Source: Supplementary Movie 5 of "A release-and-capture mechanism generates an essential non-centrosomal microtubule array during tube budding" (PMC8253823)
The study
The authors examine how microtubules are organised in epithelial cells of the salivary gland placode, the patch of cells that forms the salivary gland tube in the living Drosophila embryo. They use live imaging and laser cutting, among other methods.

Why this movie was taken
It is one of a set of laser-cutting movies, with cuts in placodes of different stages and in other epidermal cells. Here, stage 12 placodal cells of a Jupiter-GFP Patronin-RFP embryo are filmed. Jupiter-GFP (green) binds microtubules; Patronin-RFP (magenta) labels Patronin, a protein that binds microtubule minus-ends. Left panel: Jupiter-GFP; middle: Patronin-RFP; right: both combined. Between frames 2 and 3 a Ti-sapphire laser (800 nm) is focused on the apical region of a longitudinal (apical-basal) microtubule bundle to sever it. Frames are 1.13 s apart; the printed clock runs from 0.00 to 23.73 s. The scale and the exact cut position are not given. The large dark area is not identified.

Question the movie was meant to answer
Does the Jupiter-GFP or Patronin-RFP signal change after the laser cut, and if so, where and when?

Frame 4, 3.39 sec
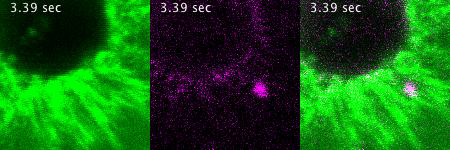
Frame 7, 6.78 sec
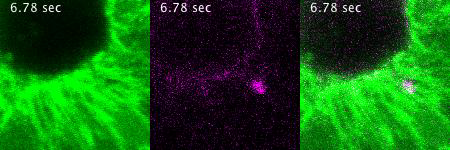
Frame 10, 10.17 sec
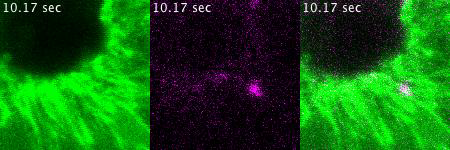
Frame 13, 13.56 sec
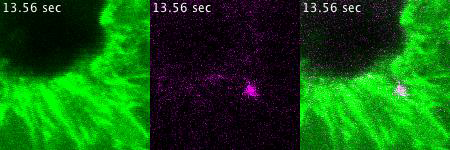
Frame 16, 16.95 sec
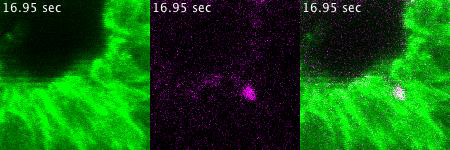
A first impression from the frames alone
Jupiter-GFP gap fills unevenly and lingers on the apical side of the spot. Frames: the initial round loss is centred on the spot, but by about 6.8 s the remaining deficit is a thin slit offset apically, while signal over the spot and basal to it has largely returned; the slit is hard to find by about 16 s. Established knowledge: cutting an apically anchored microtubule leaves an exposed plus-end on the apical stub, which tends to shrink, and a new minus-end on the basal fragment, which Patronin can stabilise. Inference: an apical residual gap is what such asymmetric stability would give, with the spot marking the retained basal side. Simple bleaching recovery should be more symmetric, although a pre-existing pale strip between cells or tissue sliding could leave the same slit.

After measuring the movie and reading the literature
Microtubule gap sits off-centre after laser cut
In one laser cut in a fly embryo, the dark gap in the microtubule signal lies slightly towards the cell's apical end of the bright Patronin-RFP spot, but it does so from the first image after the cut and does not grow, so the movie cannot show that one cut end is less stable than the other.

What cannot be settled comes first. There is one stage 12 cut, no cut that bleaches without severing, no marker of growing ends and no Patronin-depleted cut. The cause of any asymmetry is therefore untested.

When the laser hits the apical part of a microtubule bundle, Jupiter-GFP drops in a blob and a Patronin-RFP spot appears in the same frame. The remnant narrows to a slit in frames 6-10. It is more than noise: the tracked loss exceeds all ten uncut sites at frames 7, 8, 9 and 11 and nine of ten at frame 10.

The reader said the slit lies apical of the spot. After correcting for the pre-cut pattern, that holds in 9 of 9 frames at three fit sizes, and symmetric holes planted at ten uncut sites never gave so large a mean apical offset. This overturned my own first reading, that a pale strip at the bundle edge explains the position. The strip is there before the cut and probably shapes the slit, but a symmetric hole on the spot predicted the darkest pixel's lateral position only at frames 7-9, failed at frame 10, and left the apical part unexplained. The gap is also displaced sideways, and the darkest raw pixel mainly so.

The reader's time course does not hold. The hole is already about 3 px apical in the first image after the cut, and at the tightest fit it stays at 1.8-3.8 px. Wider fits drift apically late, where a second dark strip enters the window. The apical flank is dimmer than the basal by 0.15-0.21 at frames 3-5, but by only 0.04 on average at frames 7-11, which 3 of 10 uncut sites match or exceed. So the gap does not linger selectively on the apical side.

The reader's mechanism predicts a shrinking apical stub and a protected basal end. The side and the early flank difference agree; the lack of growth and the even later refilling do not. In the one spindle cut the hole lies away from the upper pole in 9 of 9 frames, opposite to prediction, but that fit is poor. Movie 4 is also off-centre but has no readable axis.

The source paper shows the early loss in Fig. 7k, stops at 5.65 s and quantifies only Patronin-RFP, as does Supplementary Fig. 5. Verdict, inferred: spot and wound are off-centre from the start in this one cut, by about 0.3 um, near the resolution limit; fast loss from the apical stub remains possible but unproven.

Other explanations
(a) Apical stub shrinks, Patronin keeps the basal fragment (first reader): about 20%. FOR: side of the offset is as predicted in 9 of 9 frames, 0 of 10 spiked sites reach it, and apical loss exceeds basal at f3-f5. Very fast shrinkage before f3 is not excluded. AGAINST: no later growth; flanks near equal at f7-f11, 3 of 10 uncut sites as unequal; in the spindle cut the hole lies below the spot, away from the upper pole, in 9 of 9 frames at each radius, opposite to prediction, but the fit width sits at its bound in most frames and the pole moves, so the counter-test is weak. 
(b) Pre-existing pale strip plus sliding alone: about 15%. FOR: strip is there before the cut and the gap travels apically with the spot. AGAINST: offset survives division by the pre-cut image and the spike-in test. 
(c) Constant red-green misregistration: about 4%. AGAINST: hole-spot vectors differ in direction between the three movies. 
(d) Bleed-through of the spot into green: about 4%. AGAINST: no bright green core at f3 although red is 239; red-green pixel correlation 0.22 and 0.19 at f3-f4, then -0.16 to 0.14. FOR: those f3-f4 values and a slight core at f4 leave room for a small contribution. 
(e) Noise or focus only: about 2%; loss starts at the cut and exceeds 9-10 of 10 uncut sites.

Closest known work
Nearest opened: PMC8253823 (source). Same cut, same claim that Patronin binds the new minus-ends; it does not measure which side of the gap the spot lies on or how the green signal refills. PMC4943857 (opened): Patronin/Shot foci capture and stabilise minus-ends and support apical-basal arrays; no laser cut in passages read. PMC8335404 (opened): Patronin in fly abdominal epithelium; keyword search showed no cutting. PMC5898915 (opened): CAMSAP2 in endothelial cells; laser passages concern other uses. PMC6469034, PMC6868217, PMC9998277, PMC10940162: not opened, search openings only. That new plus-ends shrink and new minus-ends are more stable after cutting is established knowledge; no open paper testing it by cutting was returned. What is left as new is only a small hole-spot offset in one cut.

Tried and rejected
My first reading, that the offset is mainly lateral and is explained by the pale strip, was rejected by the spike-in test. Also run: annulus-registered tracking, kymographs, hole fits, ten uncut sites, flank ratios, symmetric-hole prediction, red-green correlation. Not usable: Movie 3 as a bleach control, because no cut-site loss could be located and the laser was aimed where there are no microtubules. Rejected as full explanations: noise, constant channel shift, strong bleed-through. Saturation is limited (4-7% of pixels). Only two pre-cut frames exist.

